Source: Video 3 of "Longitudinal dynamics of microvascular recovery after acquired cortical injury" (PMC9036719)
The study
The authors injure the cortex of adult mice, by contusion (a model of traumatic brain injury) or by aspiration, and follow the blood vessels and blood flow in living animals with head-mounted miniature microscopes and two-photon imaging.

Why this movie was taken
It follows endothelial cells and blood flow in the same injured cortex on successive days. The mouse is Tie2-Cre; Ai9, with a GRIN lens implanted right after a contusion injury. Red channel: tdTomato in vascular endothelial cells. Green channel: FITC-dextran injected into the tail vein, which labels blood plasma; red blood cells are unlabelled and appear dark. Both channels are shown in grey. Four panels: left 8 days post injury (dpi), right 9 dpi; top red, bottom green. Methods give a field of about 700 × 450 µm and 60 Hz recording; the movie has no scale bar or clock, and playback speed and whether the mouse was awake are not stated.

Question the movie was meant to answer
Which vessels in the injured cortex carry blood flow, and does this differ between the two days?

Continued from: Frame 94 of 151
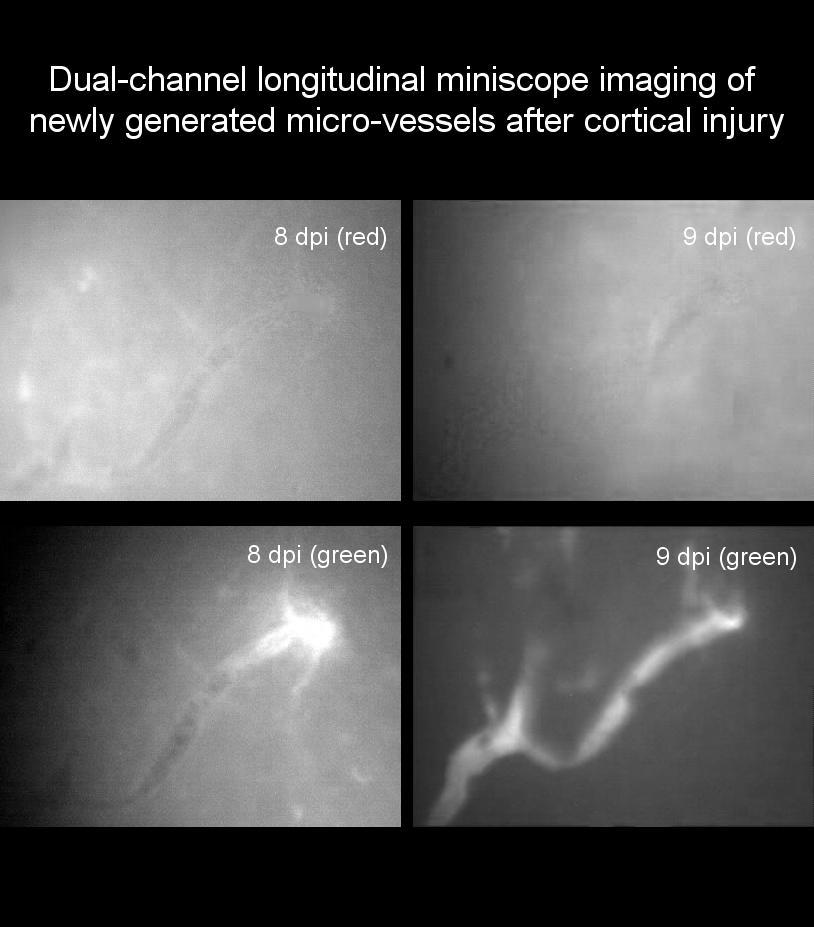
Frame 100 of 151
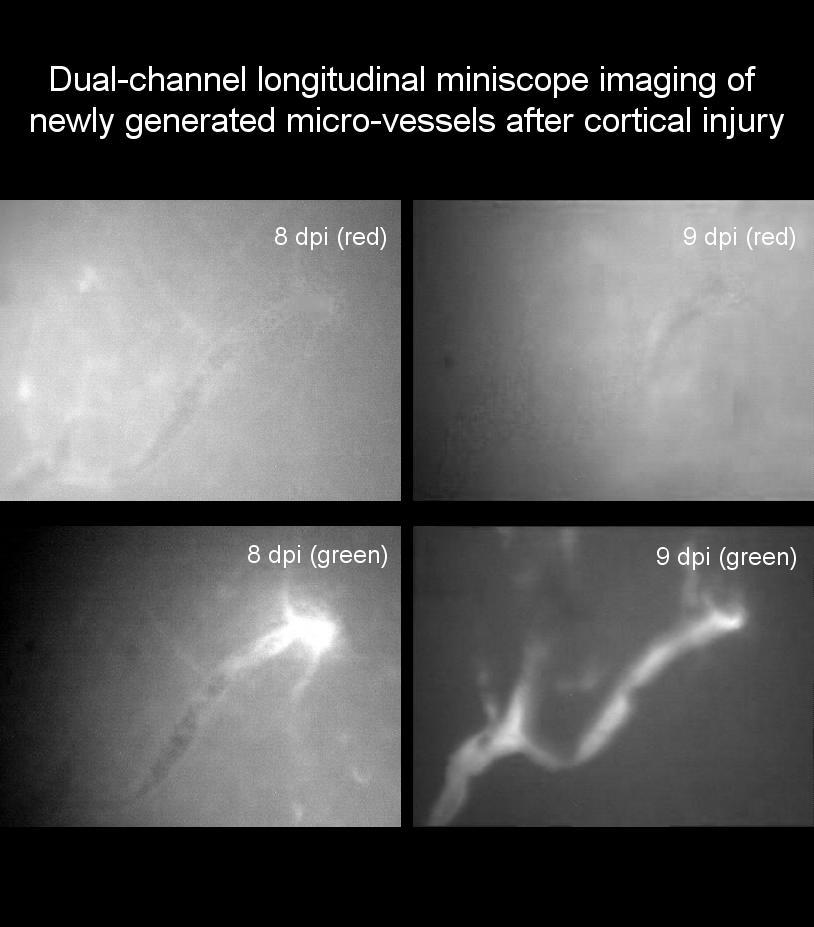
Red cells in the lower stretch of the 8 dpi vessel pass through about one and a half beats and stay trapped. The dark bands slide away from the dextran-rich end, drift back and slide away again by a few micrometres. The broad patches at the end are the same bands near the lower limit of their travel. The tube stays fixed. Movement of this kind shows that the column is soft and open to the pulse, and it supplies almost no fresh red cells to the tissue.

The side branch remains a thin, dextran-lit line reaching the vessel just above the dark patch, so plasma probably occupies it. It neither rocks nor shows anything travelling, so its flow is unknown.

At 9 dpi streaks continue to pass from the neighbour's trunk to the upper end of the main vessel, clearest in the upper part. The circuit and its midway step do not change shape, as expected when flow is steady through tubes of fixed calibre.

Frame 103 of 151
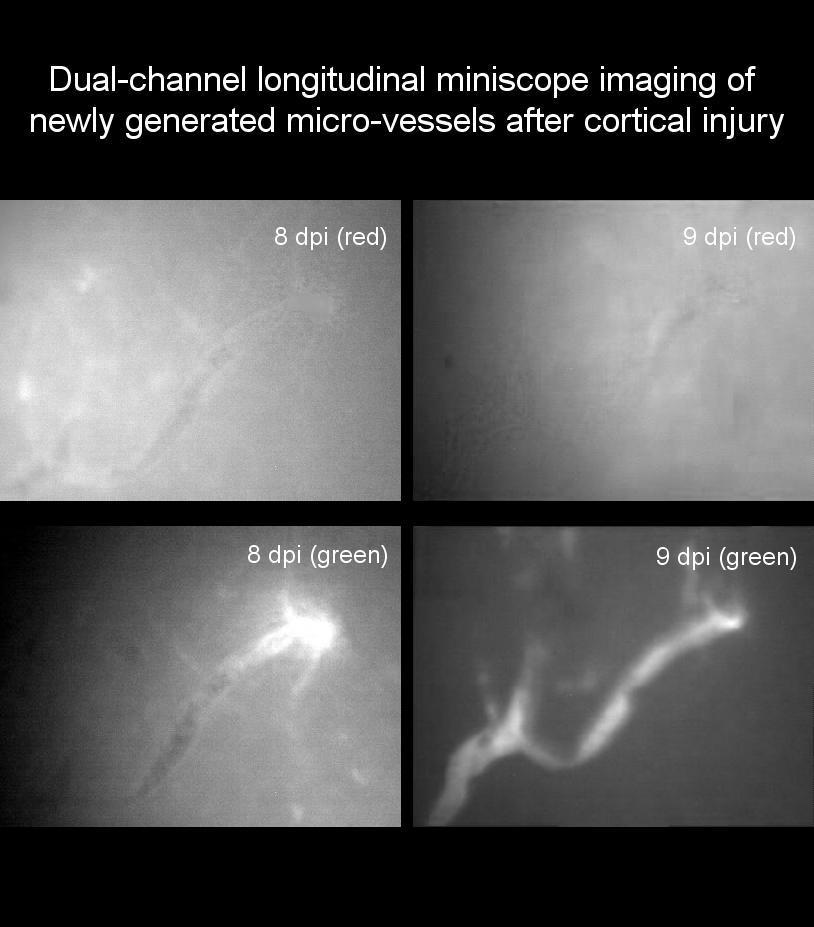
The red-cell column in the 8 dpi vessel moves back toward the dextran-rich end by about 3–4 µm over these three frame steps, with the tube and its branch points in place. The bands blur into a finer column and then sharpen again, and the patch nearest the branch seems to fade and return. Both are effects of the slide, seen in every beat, and do not mean that cells have come and gone.

The 8 dpi tdTomato silhouette continues from the lower stretch toward the dextran-rich end, which supports one continuous vessel. Its faint changes of texture follow the beat.

At 9 dpi streaks pass up the main vessel and along the trunk as before, about 70 and 30 µm per frame. The whole image shifts very slightly for two frames around frame 101, as it did near frames 26 and 60, probably with breathing, and the streaks keep their direction through it. The changing tdTomato silhouette of the main vessel is too weak to add to this.

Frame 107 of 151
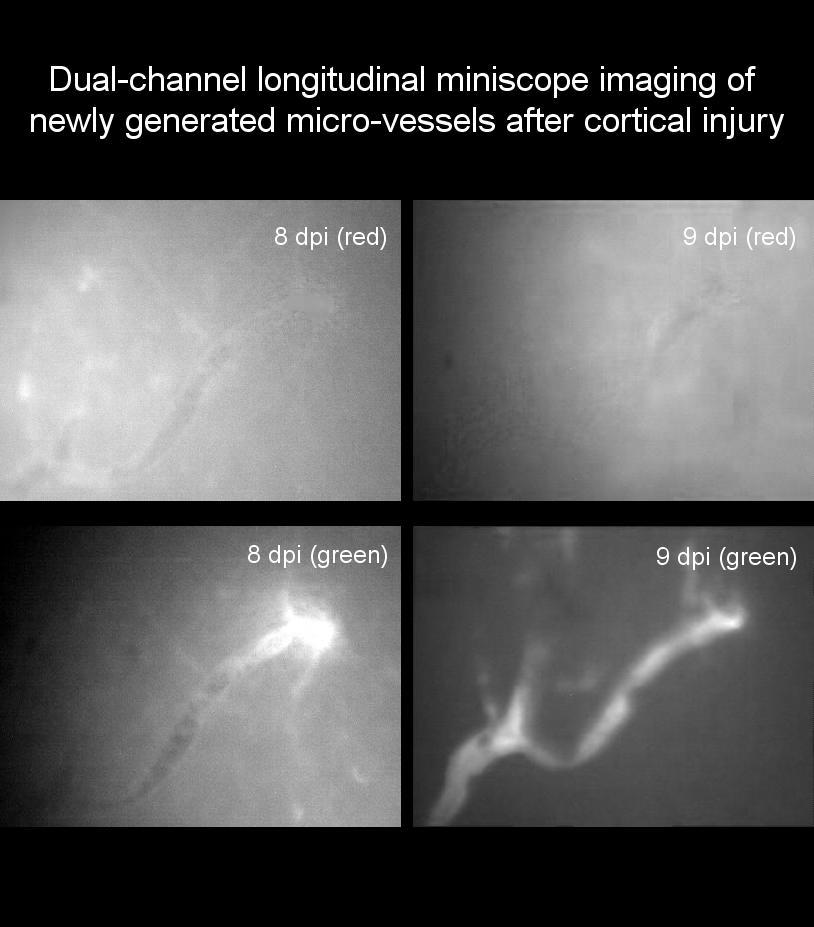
The red-cell column in the 8 dpi vessel completes one full beat in these four frame steps, sliding away from the dextran-rich end and coming back to where it began. The evenly spaced chain at frame 107 is therefore close to the pattern at frame 103. The darker core in the lower part of the dextran-rich segment belongs to the same rocking mottling, so red cells occupy both stretches of one lumen without passing from one to the other by more than a few micrometres.

The tdTomato silhouette keeps the vessel's place and width, with contrast near its limit.

At 9 dpi streaks move along the neighbour's trunk, round the bend and up the main vessel, in the same direction as throughout. The dark spot in the neighbour stays fixed beside them. The contrast between the two days is thus between blood that returns to its starting point with every beat and blood that does not.

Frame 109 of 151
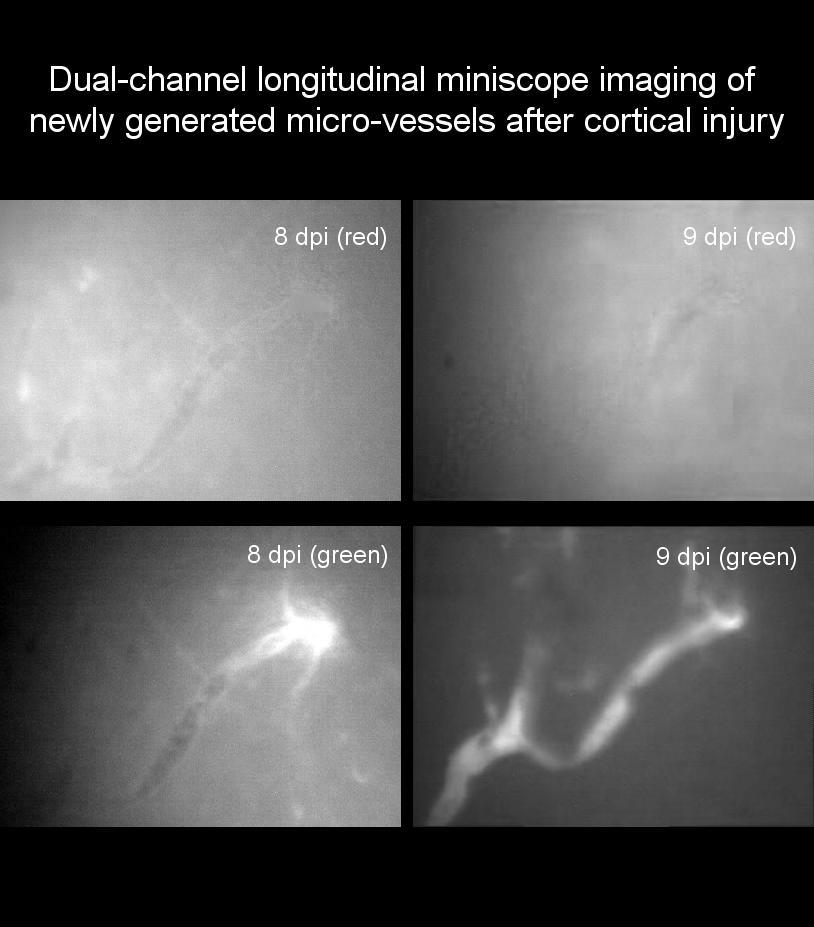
The red-cell column in the 8 dpi vessel slides away from the dextran-rich end by about 4–5 µm in this interval, one of its larger beats. The mottling just above the faint side branch shifts with it, which leaves the lumen there looking smoother and more evenly dextran-lit for a moment. A plasma-rich portion probably occupies that stretch at this phase of the beat. It is not a filling front, because the dark lower stretch stays dark and the bands keep their order. Below, the chain seems to merge into longer patches for the same reason.

In the tdTomato channel the side branch is close to the noise in any single frame, but a thin pale line lies in the same place as its dextran line, which modestly supports an endothelial branch joining there.

At 9 dpi the circuit stays filled and its outline steady. Two steps are too few to follow the streaks along the whole route, and nothing suggests that flow has stopped.

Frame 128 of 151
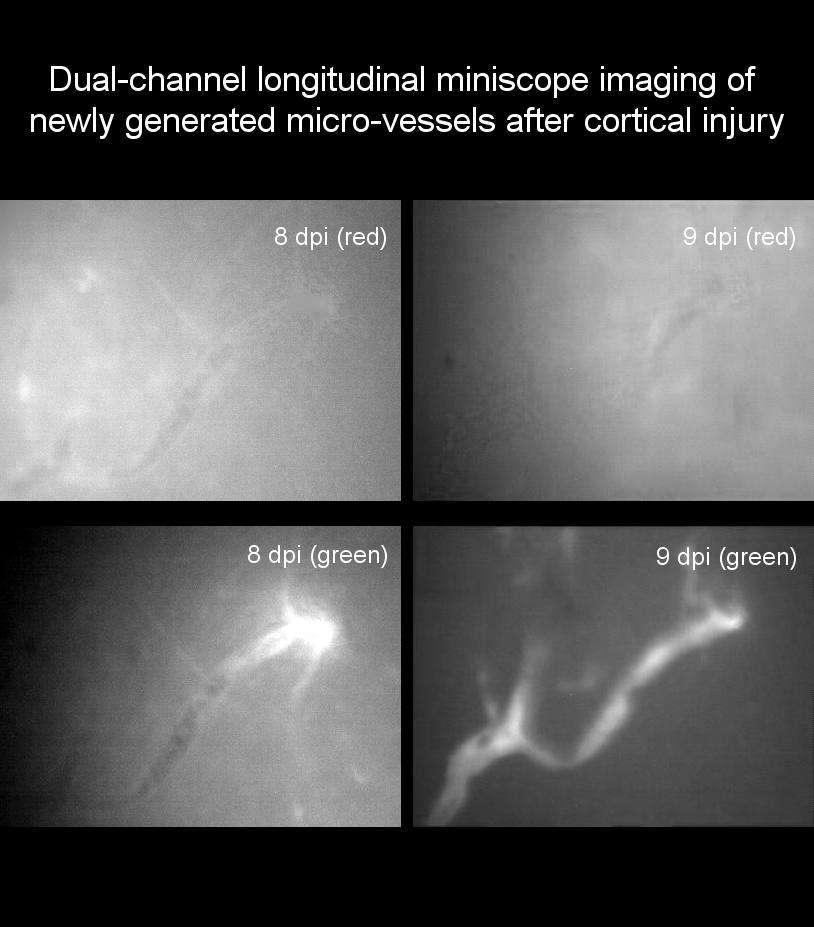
Red cells in the lower stretch of the 8 dpi vessel rock through about four regular beats, every four or five frames, with no pause and no net drift. The small, closely spaced clumps at the end are the familiar dark bands at one phase of a beat. The dextran-rich upper segment keeps its extent. Blood that has rocked for this long without advancing is best described as stalled, with the pulse still reaching it from the bright end. The side branch's pale tdTomato line lies where its dextran line lies, but its apparent length in single frames is too close to noise to interpret.

At 9 dpi the uneven texture on both sides of the midway step is moving blood: streaks travel from the neighbour's trunk, through the bend, to the upper end, faster in the main vessel than in the trunk. The trunk is somewhat wider, which would account for part of the difference. The neighbour's thin upper side branch keeps the same pattern, jittering in place, so flow seems to favour the main route.

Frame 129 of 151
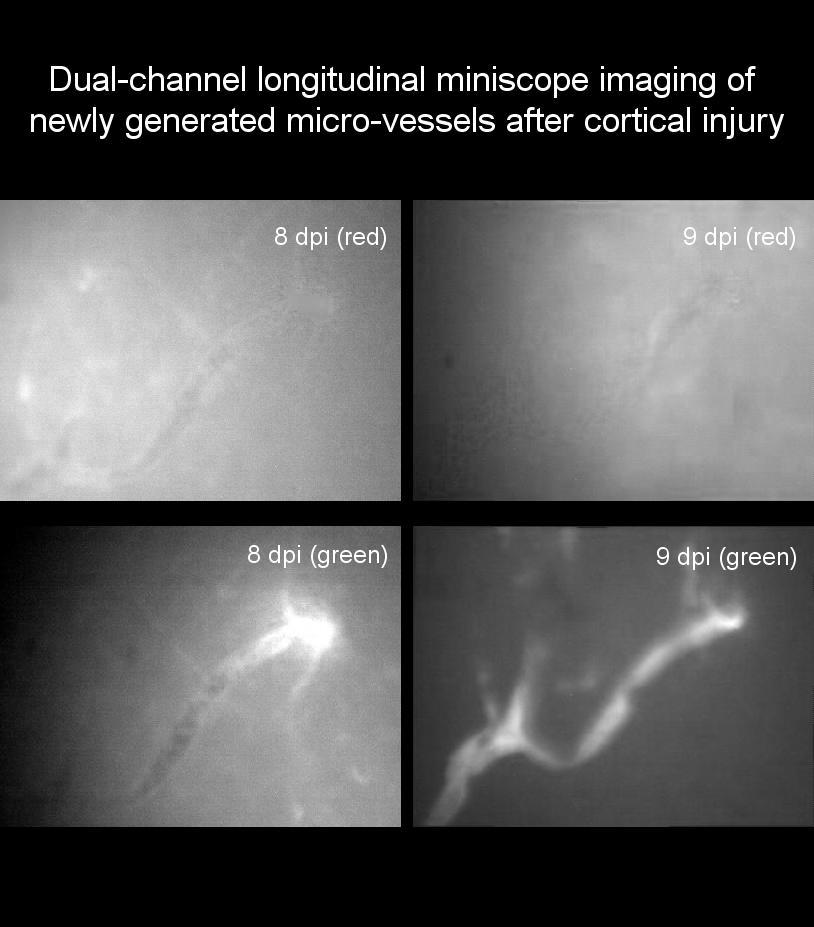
The red-cell column in the 8 dpi vessel shifts only slightly over this single frame step, by about 1 µm toward the dextran-rich end, as it begins the return half of a beat. The dark patches below the faint side branch and farther down stay in nearly the same places, and the wall and the reach of the dextran-rich segment are unchanged.

The side branch's faint dextran line still reaches the vessel, so a plasma-containing branch remains plausible. Its tdTomato line is at the noise level in single frames, and its apparent fading here has no meaning.

At 9 dpi the streaks take a clear step up the main vessel, about 80 µm in the upper part and about 70 µm below the midway step, in the direction seen throughout. The dark spot in the branched neighbour keeps its contrast, so it is not affected by the passing blood and is probably a gap between branches.

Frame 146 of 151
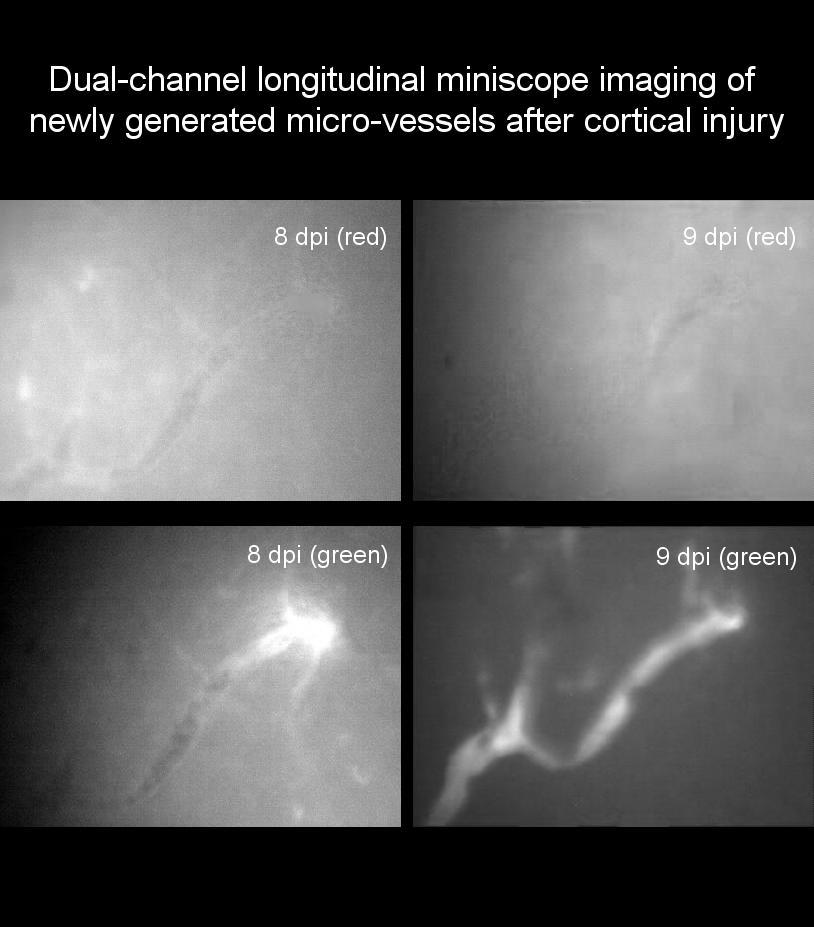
The red-cell column in the 8 dpi vessel rocks through three more beats and then comes to rest. From about frame 143 the dark bands are held, displaced a few micrometres toward the dextran-rich end, and they are still there at frame 146. The pattern is almost the same as in the holds at frames 15–20 and 71–76, so after more than 120 frames the column still contains the same cells in the same order. The best reading is a stalled column that recoils whenever the pulse pauses. The background brightens again, as in the first hold, so a small change of focus may accompany it.

The side branch's pale tdTomato line coincides with its dextran line, which favours a real endothelial branch whose signal sits near the noise, but inflow is still not shown.

At 9 dpi streaks continue from the neighbour's trunk to the upper end of the main vessel without interruption, while the dark spot stays where it was. Flow there is now well supported and has kept one direction.

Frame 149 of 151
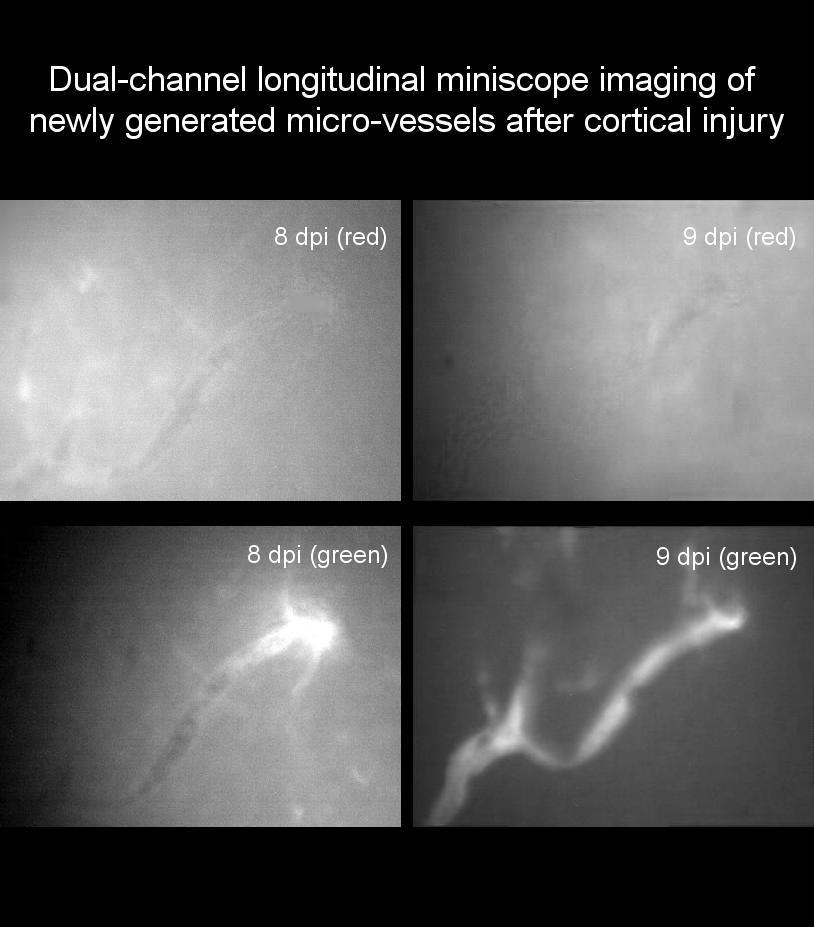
The red-cell column in the 8 dpi vessel stays held toward the dextran-rich end and begins to slip back only at frame 149. For most of the interval the dark bands do not change, so the paler, smoother look at the end marks the release of the hold and not a new arrangement of cells. The wall and the reach of the dextran-rich segment do not move. The holds come at irregular intervals of roughly sixty to seventy frames, which would suit missed beats or deep breaths, although neither is recorded.

Blood here therefore moves only to and fro by a few micrometres. That is the rocking expected when the pulse presses on a column with no outlet or no pressure difference across it.

At 9 dpi streaks still travel up the main vessel, about 75–80 µm per frame in its upper part. The fuller dextran filling than at 8 dpi goes with real flow, although tracer dose, time since injection and focus could still affect its brightness.

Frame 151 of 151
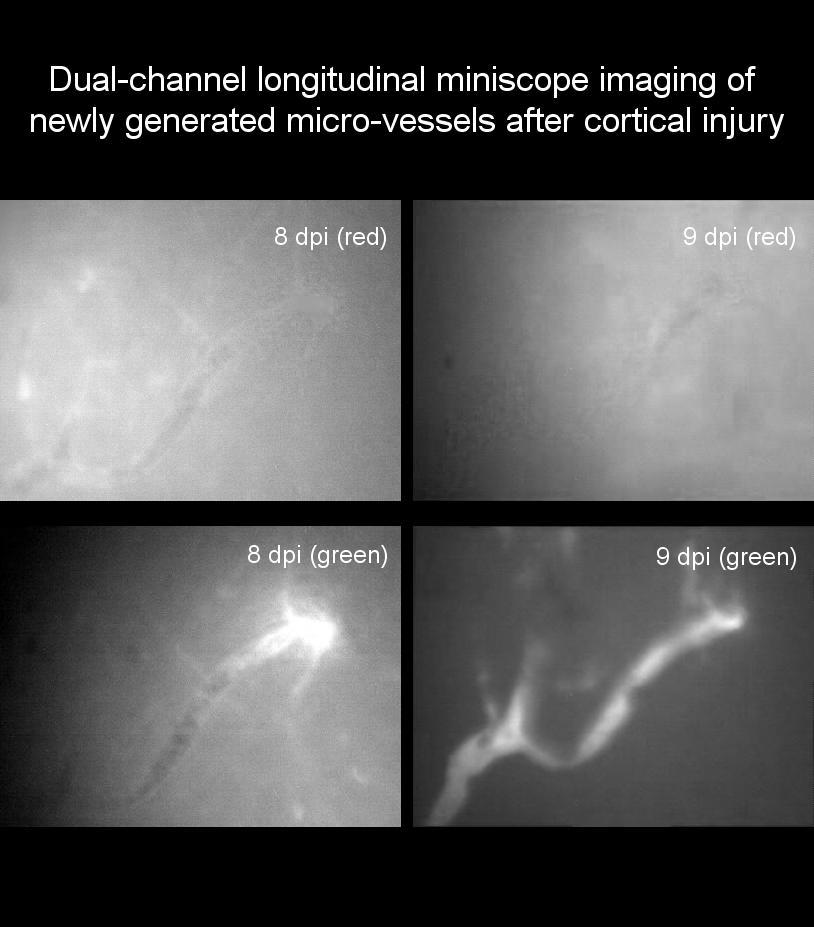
The red-cell column in the 8 dpi vessel is loosening from its hold and still sits slightly toward the dextran-rich end. The darker clumps midway down and the patch below the faint side branch are the bands present from the start. The recording therefore ends with the same trapped cells in the same tube, and no through-flow has been seen on this day.

At 9 dpi plasma fills the same circuit. These last two steps are too few to measure the streaks well, but nothing breaks the flow from the neighbour's trunk toward the upper end of the main vessel.

The 8 dpi tdTomato channel already shows a faint dark silhouette running from the vessel's lower end, round the bend and into the branched neighbour. That neighbour probably already held red cells at 8 dpi, so the change by 9 dpi is more likely the start or return of flow in an existing path than a new connection. Why the blood was stalled is not shown, and two days alone do not show that these vessels formed after injury.

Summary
Endothelial tubes in injured cortex can deliver oxygen only when they join a circuit driven by a pressure difference; plasma and red cells then share the lumen. At 8 dpi, one vessel has a dextran-rich upper end and a lower stretch darkened by red cells, which probably absorb light through haemoglobin. From frame 1 to frame 151 the same dark bands stay in the same order. They rock to and fro by about 4 µm every four to five frames inside a fixed wall, and stop for several frames three times (15–20, 71–76, 143–149). There is no net advance, so this blood is stalled but still feels what is probably the pulse.

At 9 dpi, plasma fills what is probably the same vessel, through a bend into a branched neighbour, and the blood flows. Streaks travel from the neighbour's trunk, round the bend and up the main vessel throughout, about 30 µm per movie frame in the trunk and about 75 µm in the upper main vessel. Playback speed is not stated, so these are not speeds per second. The movie's title calls these vessels newly generated, but neither their formation nor their growth is seen.

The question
The movie answers it for the main route. At 8 dpi, the main vessel and the short branch descending from its bright end contain red cells that rock in place (all frames; clearest at 56–57 and 92–94), with no through-flow seen. The thin side branch probably holds plasma, but its flow is not shown. At 9 dpi, the neighbour's trunk, the bend and the main vessel carry blood in one direction (for example 1–15, 25–44, 60–79, 129–146). The neighbour's thin upper side branch only jitters in place, so it may carry no through-flow. The two days therefore differ in flow. One short recording a day cannot say whether the 8 dpi stall lasted or when flow began. Dose, time since injection and focus could affect dextran brightness, but not turn rocking into steady travel.

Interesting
1. Flow appears in a path that was probably already there. The 8 dpi tdTomato channel shows a dark silhouette of the bend and neighbour, and upper end, bend and junction keep the same proportions at 9 dpi, only about 17% smaller in the image. A plug clearing, an outlet opening or a change of pressure could release the column. After brain injury, capillary stalls are described as potentially reversible and attributed to leukocytes, pericytes or microthrombi (PMC13681361), but this vessel appears wider than a capillary. I am fairly confident of the change in flow and not of its cause. Repeated imaging between the days, with labelled leukocytes and platelets, would test it.

2. At 8 dpi the rocking is larger toward the bright end and fades down the lower stretch, as if the pulse enters there and meets resistance beyond. During the three holds the column rests toward the bright end, as it would if beats were missed. My confidence is moderate for the gradient and low for its cause. Simultaneous heartbeat and breathing records would decide.

3. Haze surrounds the 8 dpi upper end but is much weaker at 9 dpi. Dextran pooling or leaking where blood is stalled is possible, but out-of-focus blood is as likely, and the bright end is saturated, so my confidence is low. Timed dextran leakage at matched depth and exposure would test it.

